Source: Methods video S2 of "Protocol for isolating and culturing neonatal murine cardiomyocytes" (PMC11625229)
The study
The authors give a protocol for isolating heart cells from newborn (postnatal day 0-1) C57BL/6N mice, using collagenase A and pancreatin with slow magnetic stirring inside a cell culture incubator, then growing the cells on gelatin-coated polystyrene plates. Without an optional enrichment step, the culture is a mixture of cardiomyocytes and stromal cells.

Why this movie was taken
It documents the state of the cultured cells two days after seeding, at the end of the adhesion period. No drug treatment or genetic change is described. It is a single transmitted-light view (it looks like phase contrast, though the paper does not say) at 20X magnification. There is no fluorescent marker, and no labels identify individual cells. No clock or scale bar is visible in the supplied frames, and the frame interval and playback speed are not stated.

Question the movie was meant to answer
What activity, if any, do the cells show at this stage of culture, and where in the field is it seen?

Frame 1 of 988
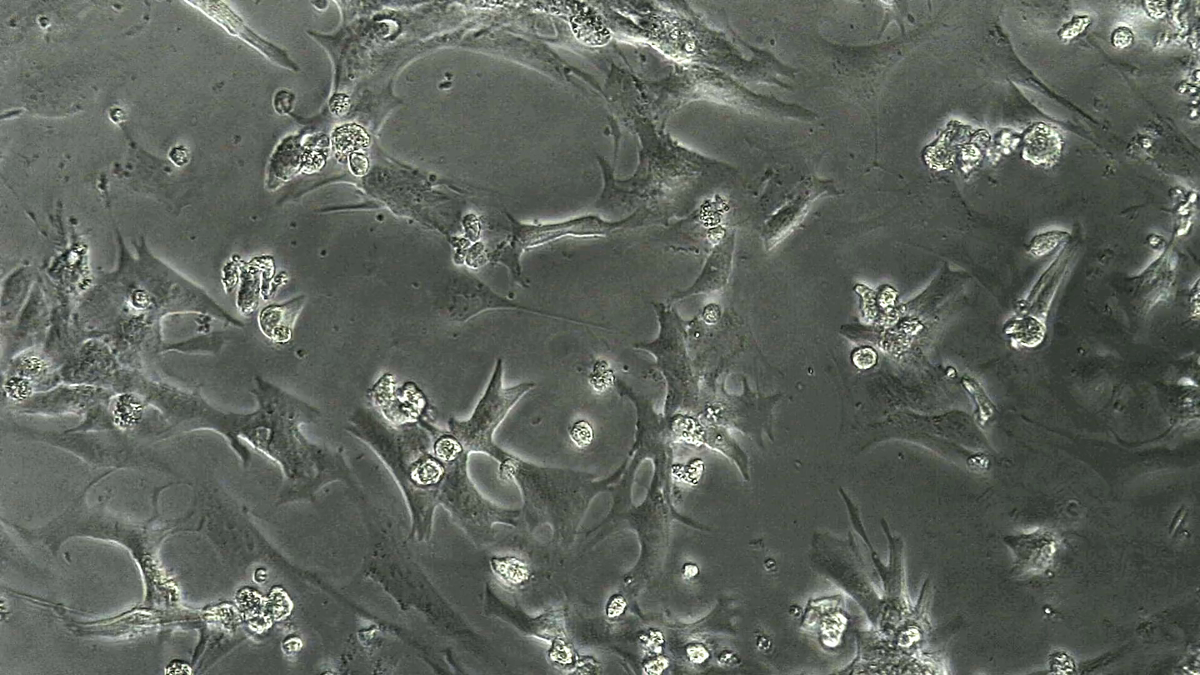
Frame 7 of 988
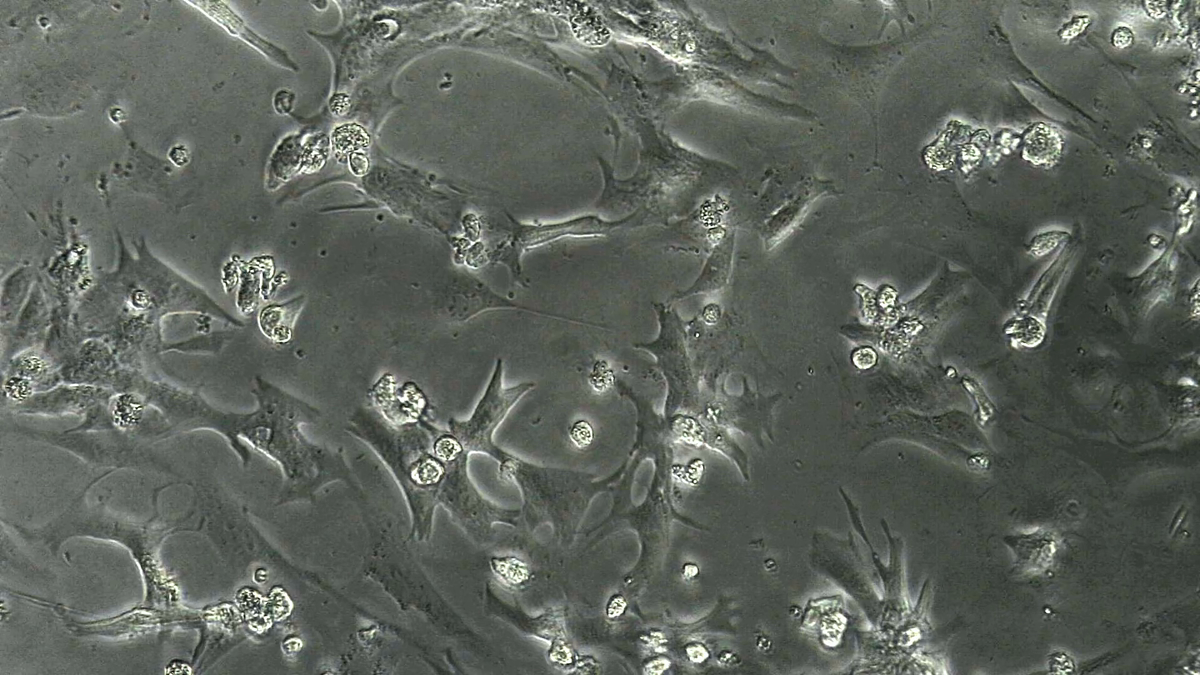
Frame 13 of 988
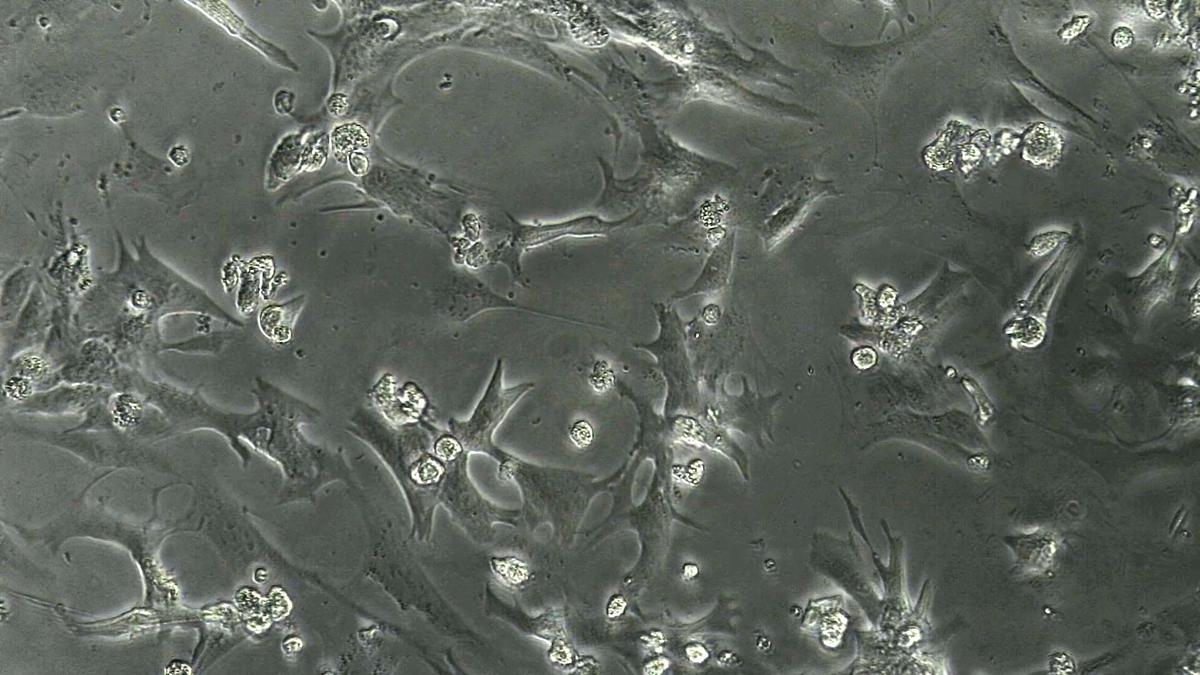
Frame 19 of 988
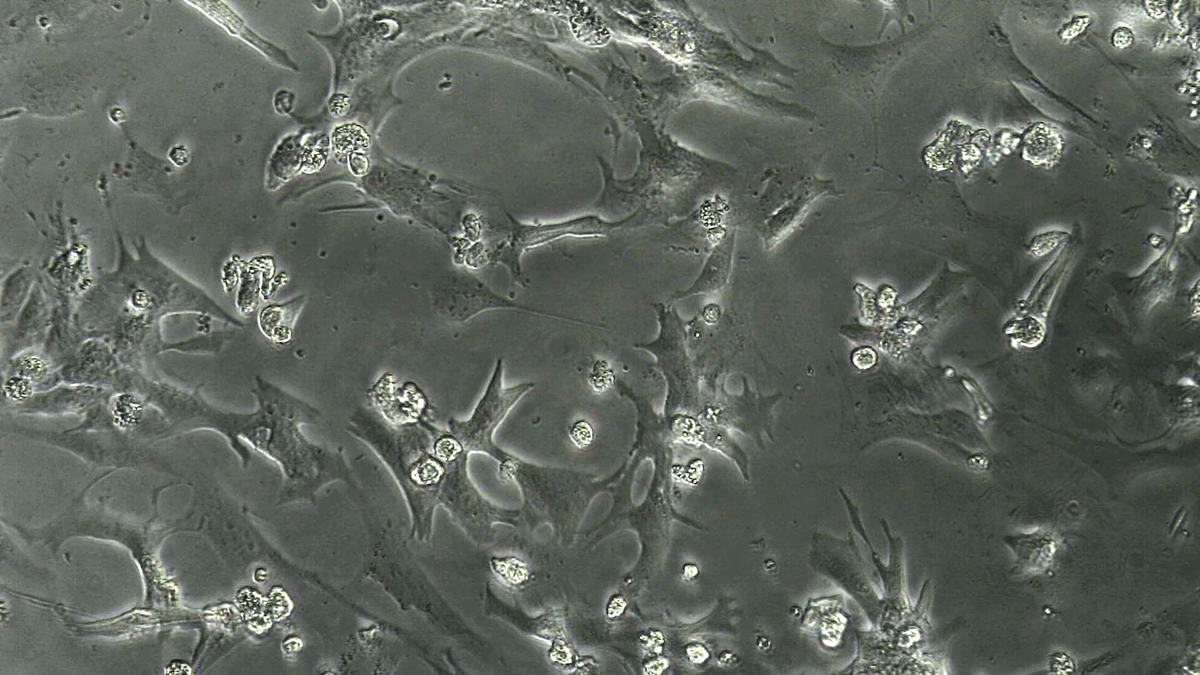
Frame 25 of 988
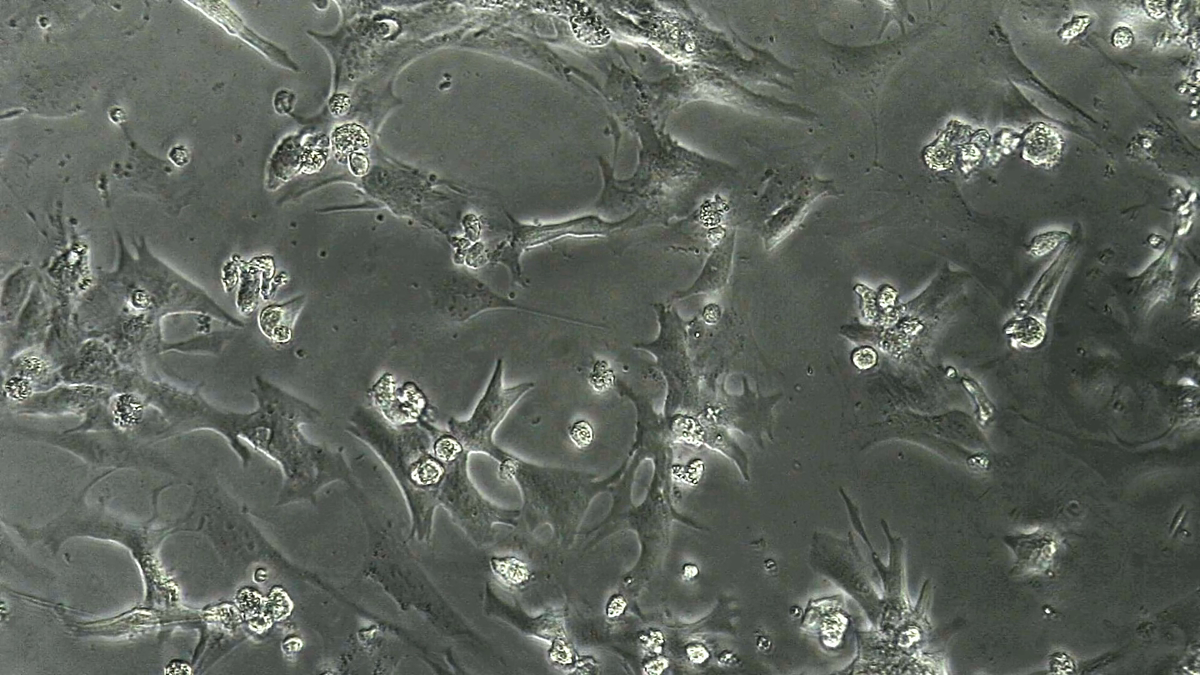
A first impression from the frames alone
Two beating networks that look physically continuous keep separate rhythms. The right limb appears to continue upward through a thin spread cell to the granular clump at the right end of the ring. Yet the notes count 42 beats in the central network and 43 in the ring, with changing phase between them. Both peaked close together in the first beat (about frames 9 to 11), then separated. Visible contact therefore does not guarantee capture here. Coupling cardiomyocytes through gap junctions normally draws them to one rhythm. The strand may be non-conducting stroma, may lack mature connexin 43, or may end in a gap that this contrast hides. The near-equal totals could also mean weak coupling with occasional phase slips, or simply chance.

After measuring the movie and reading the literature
Two bridged heart-cell networks beat out of step
In one dish of newborn mouse heart cells, two beating networks that seem joined by a thin, barely moving cell (1 of 1 such bridge studied) fall out of step, beating 43 and 42 times, although very weak influence of one on the other cannot be excluded.

The test that would explain this case, voltage or calcium imaging with staining of the bridge, cannot be run here. One of the timing tests also leans towards weak coupling. What follows concerns one bridge in one movie.

Heart cells that touch usually settle on one beat. The ring around the bare oval contracts 43 times and the central network 42 times. Parts within each network agree to about a frame. Between networks the phase difference wanders over 2.2 cycles. They start together at frame 7.5, fall half a cycle apart, realign near frame 196 and part again. The near-equal totals mean little: the far-right patch also beats 43 times without locking to the ring.

Is there weak coupling? Phase neither drifts evenly nor sits on clean plateaus. The locking index of 0.33 is ordinary against shuffled intervals and simulated independent rhythms (p 0.19-0.25), but reaches p 0.04 against circularly shifted trains, before allowing for the ten pairs examined. Neither network's interval responds to the other's phase. Simulated coupling of 12.6% of a cycle would always have been seen, 6% usually, 3% seldom. Strong capture is excluded; weak influence is not.

The bridge is visible. Motion tied to the central network falls from 0.73 pixel in the upper limb to 0.11 and 0.03 in the lower and upper bridge. This is small but exceeds every shifted control, so the bridge is slightly tugged. It shows no ring-locked motion (p 0.52 and 0.90), while the clump above follows the ring at 0.05 pixel. One territory therefore gives way to the other at the clump. A passive stromal cell is the simplest inference in this mixed culture. A quiet myocyte or a gap hidden by halo would look alike.

Elsewhere, three compared pairs of separated patches beat together (r 0.93-0.97). They were chosen for sharing a rhythm. The gap beside the ring's islet moves slightly with the ring, so faint connecting cells are possible, and the contrast with the bridge is only suggestive.

The paper reports only that cells beat; none of its four figures shows timing. The nearest opened work, PMC3123623, joined single cardiomyocytes through one fibroblast and saw synchrony gained, lost and regained. PMC8619285 saw fibroblast bridges lock clusters with stable lags. What remains is an ordinary case in an unpatterned culture, with a map of where one rhythm ends. No second movie can repeat it.

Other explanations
1. Weak coupling with phase slips (about 22%). For: locking index 0.33, the highest of ten pairs; circular-shift p 0.04; slow stretches near 0.7 cycle. Against: two other nulls give p 0.19-0.25; ten pairs were examined; no phase response in either direction; coupling of 12.6% or more is excluded in this model.
2. A physical gap (a cause within the best explanation, not separate from it). For: ring-locked motion stops at the clump-bridge boundary, and halos at both ends could hide a gap. Against: none is resolved. The net-locked tug in the bridge argues for mechanical attachment at the net end only.
3. Artefact: repeated frames, keyframe pulses or drift (about 2%). Against: these would act on all regions together, yet correlations between the five domain traces are -0.15 to 0.10.
4. Near-equal totals as a sign of coupling: not supported. The far-right patch also has 43 beats without locking to the ring (R 0.16, p 0.69).

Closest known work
Nearest: PMC3123623 (Kaneko 2011, passages opened). Single cardiomyocytes with independent rhythms synchronised through one fibroblast, then lost and regained synchrony, with asynchronous periods under 30 beats. Same: two rhythms, a non-myocyte-like link, periods out of step. Different: here whole networks in unpatterned mouse culture, link unidentified, no clear locking over about 42 beats. What is left as new is only this instance and the motion map of where one rhythm gives way to the other.
PMC8619285 (passages opened): fibroblast bridges synchronise separate clusters with stable phase lags. Different outcome.
PMC4632504 (passages opened): more fibroblasts lower beat frequency and raise intercellular resistance; no paired clusters in the passages read.
PMC517946 and PMC10891142: abstract openings only. Gaudesius 2003 seen only as a reference in a check.

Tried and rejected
Drift and keyframe flicker as the source of the rhythms. My own first wording, that the bridge is motionless: rejected, since a shift null shows small net-locked motion in both parts. My first claim that locking is simply not significant: weakened by the circular-shift test. Interval-phase response in 20 directed pairs: only far-right on net reached p 0.01, about what chance gives. Ring-net rate correlation -0.09. Ring-net trace cross-correlation peaks at 0.30. Far-right and top-right patches correlate only 0.63, so I do not claim they share a rhythm.

